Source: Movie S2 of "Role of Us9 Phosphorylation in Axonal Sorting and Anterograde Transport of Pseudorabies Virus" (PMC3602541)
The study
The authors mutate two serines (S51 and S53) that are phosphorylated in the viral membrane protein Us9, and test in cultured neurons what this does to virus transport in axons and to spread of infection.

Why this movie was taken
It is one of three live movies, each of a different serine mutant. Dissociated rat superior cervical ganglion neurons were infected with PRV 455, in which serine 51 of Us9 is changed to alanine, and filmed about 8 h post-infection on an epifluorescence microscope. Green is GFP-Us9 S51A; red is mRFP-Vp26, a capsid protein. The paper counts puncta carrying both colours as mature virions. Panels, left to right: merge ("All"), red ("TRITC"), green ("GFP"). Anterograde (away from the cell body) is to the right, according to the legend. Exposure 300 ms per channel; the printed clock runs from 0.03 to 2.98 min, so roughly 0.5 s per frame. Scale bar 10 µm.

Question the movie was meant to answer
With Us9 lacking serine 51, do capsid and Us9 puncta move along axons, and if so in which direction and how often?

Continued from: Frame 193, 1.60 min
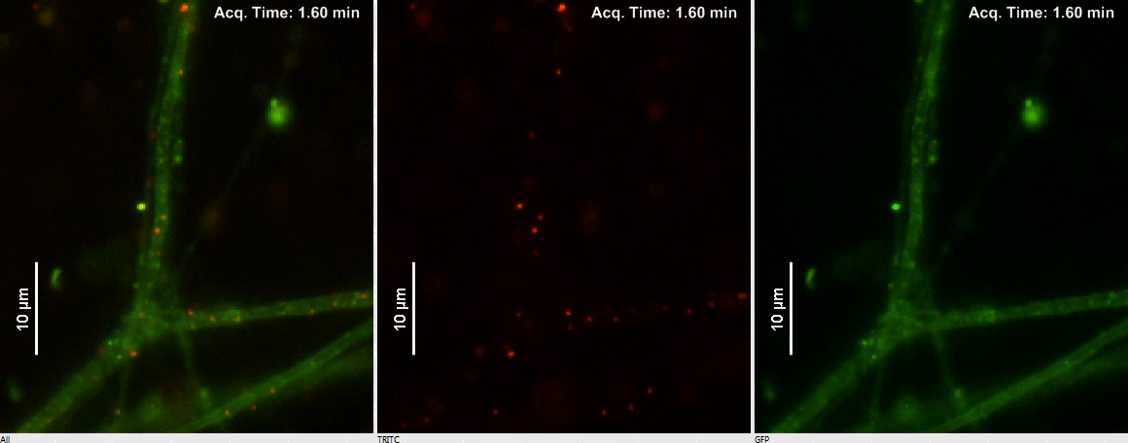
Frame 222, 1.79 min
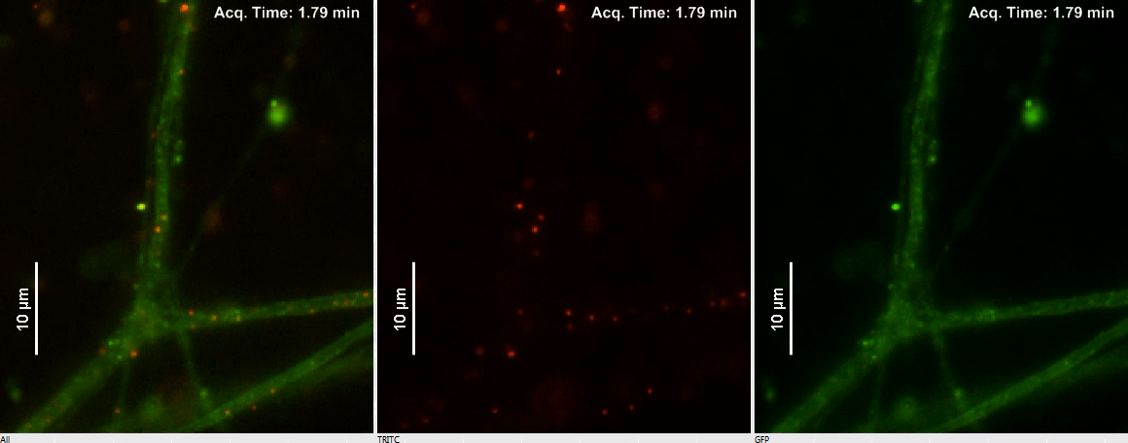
Capsid transport stays paused for a further 11 s. The candidate virion, the other capsids near the junction and the merged pair above it hold their positions within error, as do the capsid-free Us9 S51A puncta. The stall therefore outlasts the gaps between views and is not just poor sampling.

Toward the far end of the right-hand branch, the mRFP-Vp26 signal resolves into one more distinct punctum, which could be a sub-micrometre rearrangement among crowded capsids. On the cell-body side, a faint capsid brightens without moving along the axon, more likely coming into focus than arriving.

The free Us9-rich particle changes from a streak to a rounded spot, wanders irregularly, then is lost from view. Its continued movement beside motionless axonal cargo supports the idea that the stalled particles are held, perhaps by tethering, microtubule-bound inactive motors or crowding. None of these can yet be tied to the loss of serine 51.

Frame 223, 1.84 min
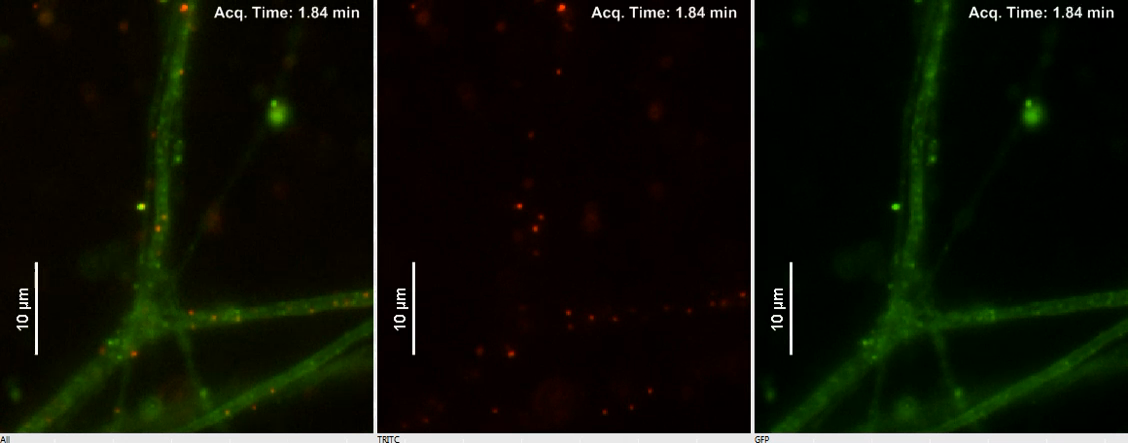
The capsid inside the junction that had been advancing shifts again, while the rest of the stalled cargo stays put. Within this single 3 s step its mRFP-Vp26 punctum moves about half a micrometre toward the base of the bundle above the junction and dims by about half. The dimming suggests that it is also moving deeper into the thick crossing of axons, out of the plane of focus, rather than leaving. The direction continues its earlier course, so a short motor-driven step into the upper bundle is likely, although one step this small could also be slack in a tether.

The Us9 S51A spots at the base of the upper bundle are in place before and after the step, so none of them can be counted as the capsid's partner. A faint Us9 spot does brighten within the upper bundle, well beyond the capsid, and is probably a separate vesicle moving or coming into focus.

The candidate virion, the merged pair above the junction and the Us9-only puncta on the cell-body side remain parked, so the movement was local to one particle.

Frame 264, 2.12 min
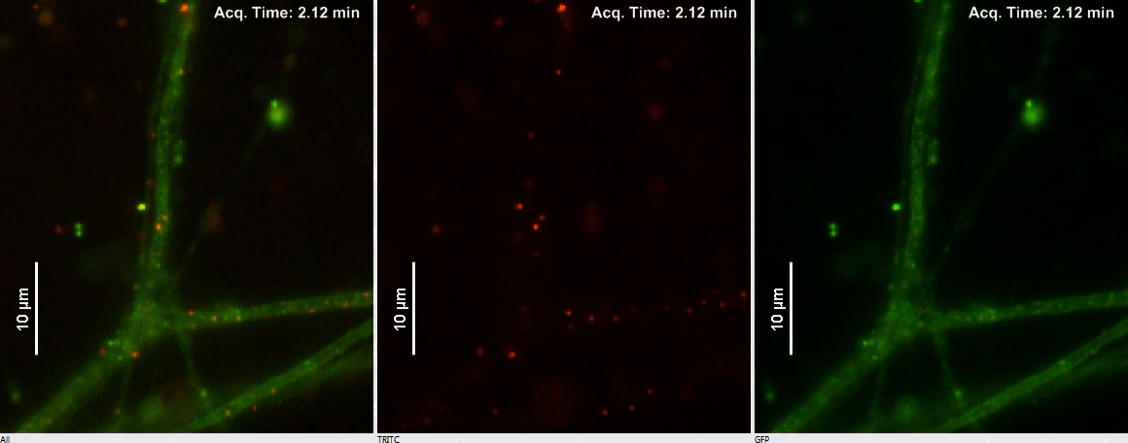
Capsid transport remains stalled across these axons for another 17 s. The candidate virion, with its capsid and Us9 S51A still overlapping, the close group above the junction and the Us9-only puncta on the cell-body side all hold their places. The dimmed capsid at the base of the upper bundle is still there and does not advance, so its last step was not the start of a new run.

The exception is far along the right-hand branch, where one mRFP-Vp26 punctum leaves its position and appears about 1 µm nearer the junction within a single 3 s step. This is probably the same capsid that had moved retrograde earlier, taking another brief, perhaps dynein-driven, step.

Outside the axons, a Us9-rich particle drifts into focus and resolves into a doublet, with mRFP signal about 2 µm away. If both signals belong to one object, it moved between channel exposures, as free diffusion or flow would allow. Such a particle may be released virus or debris, but it is not axonal transport and should not count towards the mutant's transport frequency.

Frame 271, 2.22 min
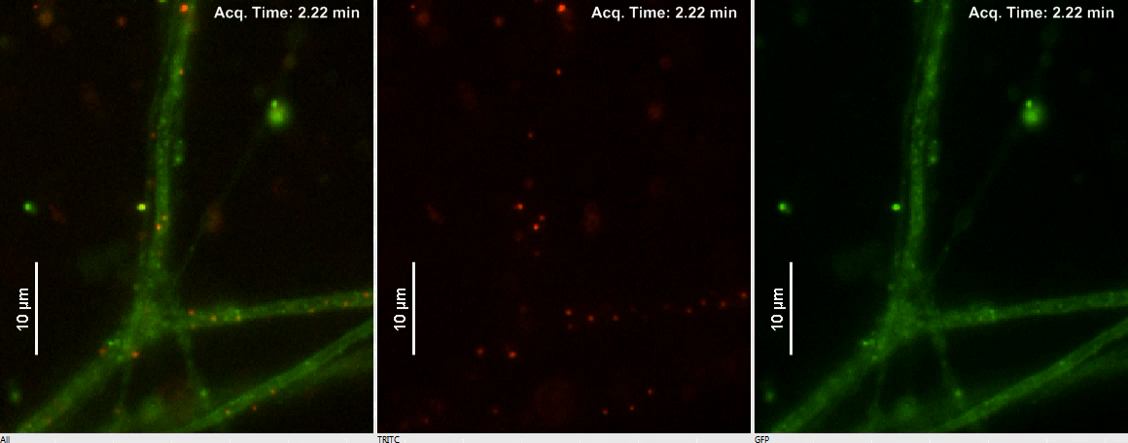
Axonal cargo stays stalled for another 6 s. The candidate virion in the right-hand branch, the capsid group above the junction and the Us9-only puncta on the cell-body side move no more than measurement error. One bright particle on the edge of the bundle above the junction clearly carries both mRFP-Vp26 and Us9 S51A, so it meets the paper's mature-virion criterion, yet it does not move. It could be parked in a thin axon or stuck to the axon surface, as a released or incoming virion would be.

The only obvious mover is the Us9-rich particle outside the axons. It covers about 6 µm in two roughly aligned steps, and that average of 1 µm/s shows that speed alone cannot identify a kinesin run. The nearby mRFP signal lies ahead of it, then overlaps it, then trails by about 3 µm. This suggests irregular diffusion or flow between channel exposures, or two separate objects, and it should not be counted as co-transport.

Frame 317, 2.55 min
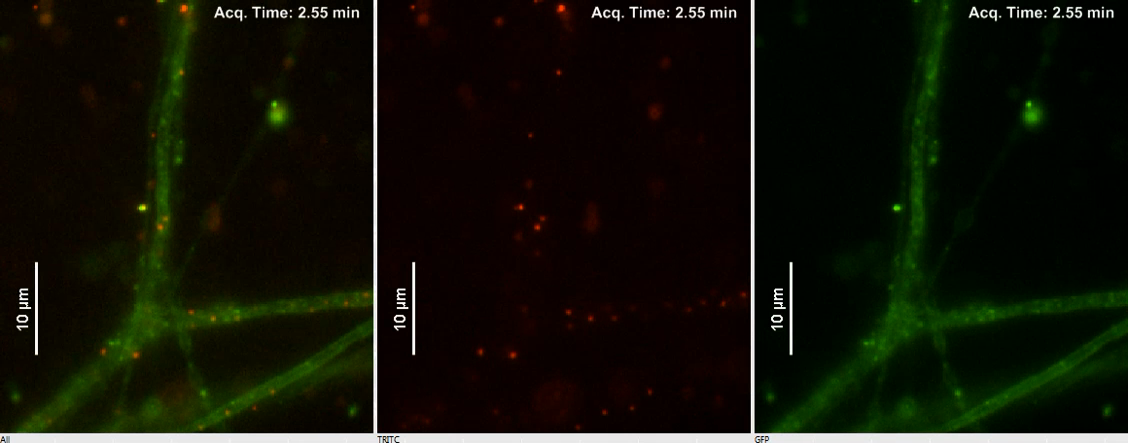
Long stalling remains the dominant state, but a new capsid enters the lower axons at the end. Over most of these 20 s, the candidate virion near the entrance to the right-hand branch, the capsid group above the junction and the Us9-only puncta on the cell-body side hold their places within error. In the last few seconds an mRFP-Vp26 punctum comes into view in the lower axons from the cell-body side, advances about 1 µm anterograde and pauses, with a GFP-Us9 S51A signal at the same place. It is therefore a second likely virion in these axons, so new cargo is still being delivered.

Farther along the right-hand branch, one or two faint puncta become distinguishable between the brighter capsids; coming into focus is as likely as slow arrival. The bright double-labelled particle beside the upper bundle stays fixed, so carrying both markers does not by itself mean active transport.

In the thin axon below the junction, a small Us9-rich widening becomes clearer. This axon has been sharpening gradually, so focus drift probably reveals a varicosity that was already there.

Outside the axons, the free Us9-rich particle blurs away within 3 s and another appears late near the lower axons, consistent with particles drifting through focus.

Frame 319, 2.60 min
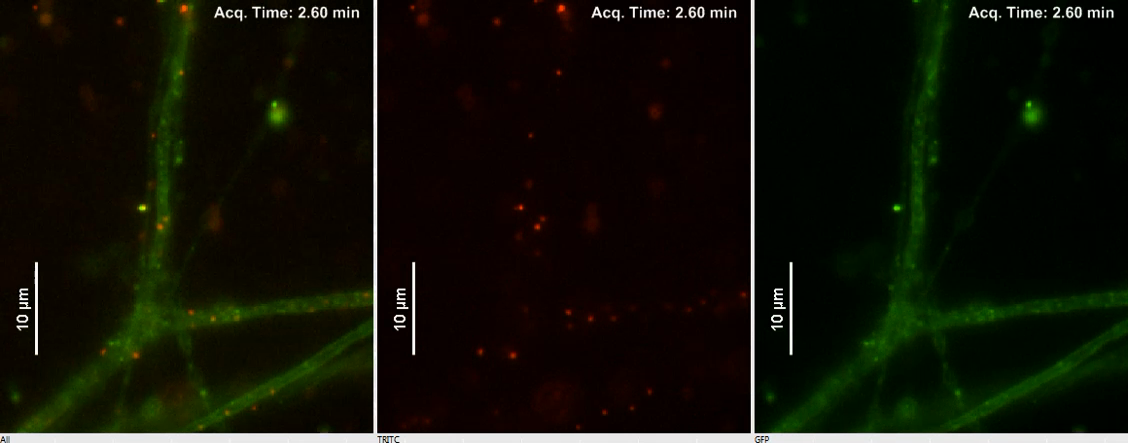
One capsid far along the right-hand branch has left its place or the plane of focus, while the rest of the axonal cargo stays stalled. Its mRFP-Vp26 punctum is distinct at the start and nearly gone within this single 3 s step, while its neighbours on either side remain. The nearest capsid on the junction side does not brighten, as it should if the missing one had stepped back and merged with it, so a retrograde step is unlikely. An anterograde exit or defocusing fits better, and no intermediate position is caught to separate them. No Us9 S51A spot can be followed with it.

The candidate virion, the group above the junction and the Us9-only puncta on the cell-body side hold still. The newly arrived capsid in the lower axons also waits, its Us9 signal still with it. The Us9-rich widening in the thin lower axon does not extend further, as expected for a fixed varicosity. The free Us9-rich particle near the lower axons is gone, as expected for drift out of focus.

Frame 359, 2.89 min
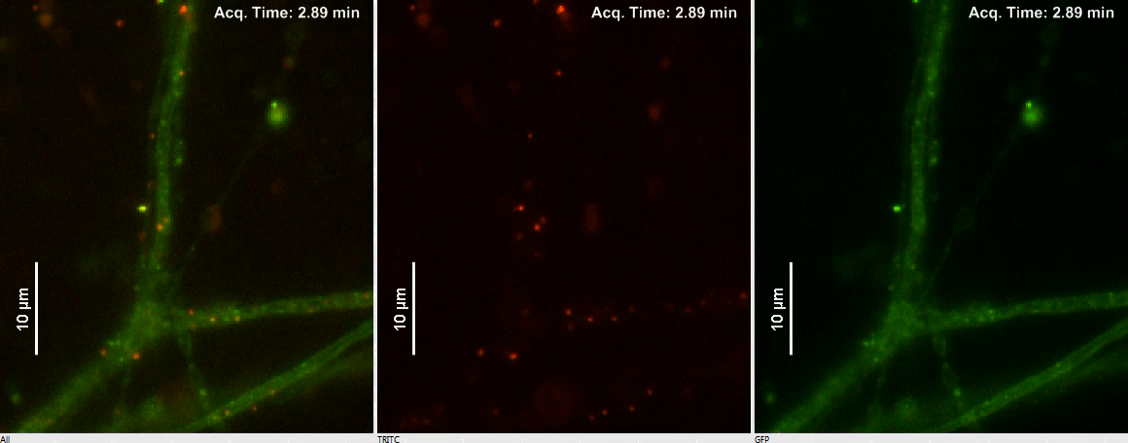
One capsid is moving anterograde in the lower axons while the rest of the axonal cargo stays stalled. The mRFP-Vp26 punctum that had arrived there creeps forward and then speeds up, covering about 1.6 µm in 17 s, with steps that lengthen from about 0.1 to 0.6 µm. A GFP-Us9 S51A spot travels with it throughout, so this is another clear case of capsid and Us9 sharing a carrier. The slow start could be a cargo pulling free of a tether or recruiting more active motors.

The candidate virion near the entrance to the right-hand branch still has overlapping capsid and Us9 signals and does not advance. The capsid group above the junction, the capsids and Us9-only puncta on the cell-body side, and the double-labelled particle beside the upper bundle also hold within error. Faint mRFP-Vp26 puncta become a little clearer in the right-hand branch, but none can be followed into position.

A few capsids have thus made stepwise anterograde runs with Us9 S51A aboard, and losing serine 51 does not abolish this movement. The long stalls of the others could reflect inactive motors, tethering or crowding, and only a matched wild-type count could show whether the mutation makes them more common.

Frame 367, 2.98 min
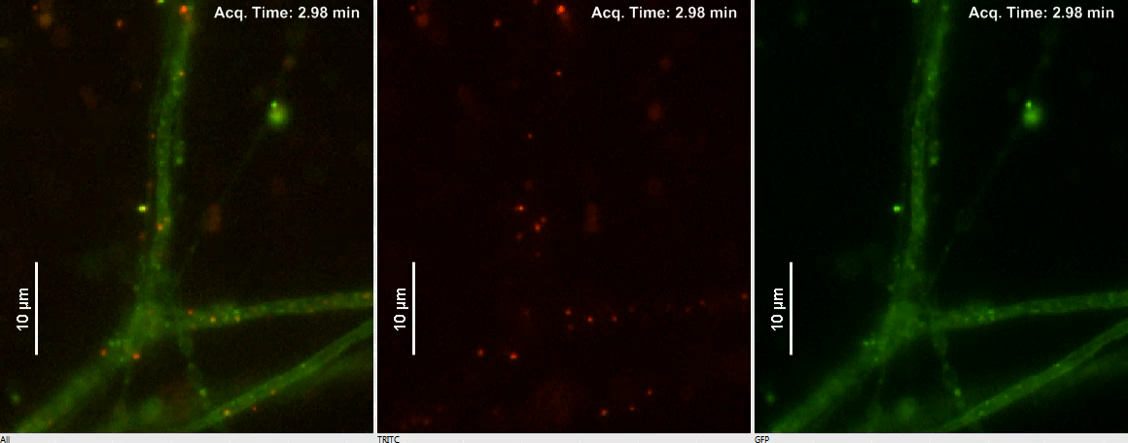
The moving capsid in the lower axons makes its longest step yet and catches up with a parked one. Its mRFP-Vp26 punctum advances about 1.1 µm anterograde in 3 s, roughly 0.4 µm/s, with GFP-Us9 S51A still beside it. It ends against a brighter capsid that ran along the same axons earlier and stopped there, and the two signals merge. A second particle halting where the first did hints at a local obstacle, although whether it will move on is not shown.

Elsewhere, axonal cargo stays stalled. The candidate virion in the right-hand branch still has overlapping capsid and Us9 signals and does not advance. The capsid group above the junction, the capsids and Us9-only puncta on the cell-body side, and the double-labelled particle beside the upper bundle also hold within error.

The candidate virion has now been parked for over 1.5 min after its anterograde bouts, so its carrier is probably held or without active motors rather than pausing briefly between runs. That other carriers still move in the same field argues against a general arrest of the axons. These runs argue against an absolute need for serine 51, but one field cannot say whether the mutation makes long stalls more frequent.

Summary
In PRV-infected neurons generally, enveloped virions travel in vesicles, and Us9 helps recruit the kinesin KIF1A for axonal sorting [PMC7010296]; whether Us9 also acts during transport within axons is disputed [PMC9866217]. Here, Us9 S51A lines the axons and mRFP-Vp26 capsids are present from 0.03 min, so both have reached the axons without serine 51; some capsids could be incoming.

Most capsids stay parked, but a few make stepwise anterograde runs. A candidate virion crosses the junction into the right-hand branch, about 10 µm between 0.21 and 0.79 min, resumes briefly at 1.07-1.17 min, then stays parked. A second capsid runs about 14 µm toward the junction (0.31-0.69 min, averaging 0.6 µm/s), pauses, and enters the junction at 1.27-1.50 min. Two capsids run in the lower axons (0.41-0.60 and 2.46-2.93 min). Us9 puncta without capsids also run outward, mainly in the first 1.2 min. Movement becomes rarer after about 1.5 min, though bleaching and focus drift make faint Us9 puncta harder to see.

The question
Yes, both move, mainly anterograde. Four capsids make runs of about 3 to 14 µm, all anterograde, at averages of 0.3-0.6 µm/s and up to 0.9 µm/s between views. A Us9 S51A spot accompanies them, clearly for the candidate virion and the late lower-axon runner, probably for the other two; it often lies slightly ahead, as expected if the channels are exposed in turn. Retrograde moves are fewer and shorter: 2 µm above the junction (0.69-0.79 min) and 1-1.4 µm in the right-hand branch (0.31-0.41, 1.36-1.50, 2.03-2.08 min). Losing serine 51 does not abolish anterograde co-transport. How often is only partly answered: four runners among roughly 30 visible capsids in 3 min, sampled about every 3 s, in one field. The companion S53A movie shows a much faster capsid run (about 2.5 µm/s), but neither companion movie is wild type, so no reduction can be claimed.

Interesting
1. Virions slow or stop around the branch point: the candidate virion parks just inside the right-hand branch, and the second runner pauses at the junction's edge for about 30 s. Crowding or a change of microtubule track could do this. Confidence is moderate for the stalling, low for the cause. Test by mapping pause sites against labelled microtubules, with wild-type Us9.

2. Above the junction, one capsid moves about 2.5 µm toward the junction (0.69-0.93 min) and merges with a neighbour, while Us9 puncta in the same bundle run outward (0.79-1.17 min). Capsid and Us9-only cargo may therefore carry different motor sets. Confidence is moderate that the directions differ, low for the mechanism. Test with faster tracking and acute kinesin or dynein inhibition.

3. Some Us9 puncta run without any capsid, such as the one in the right-hand branch at 0.03-0.31 min. They could be light particles, which are known in PRV axons [PMC6950448], or Us9 transport vesicles. Confidence is high for the movement, low for the identity. Test by adding a tegument label and comparing their speed with capsid-bearing carriers.

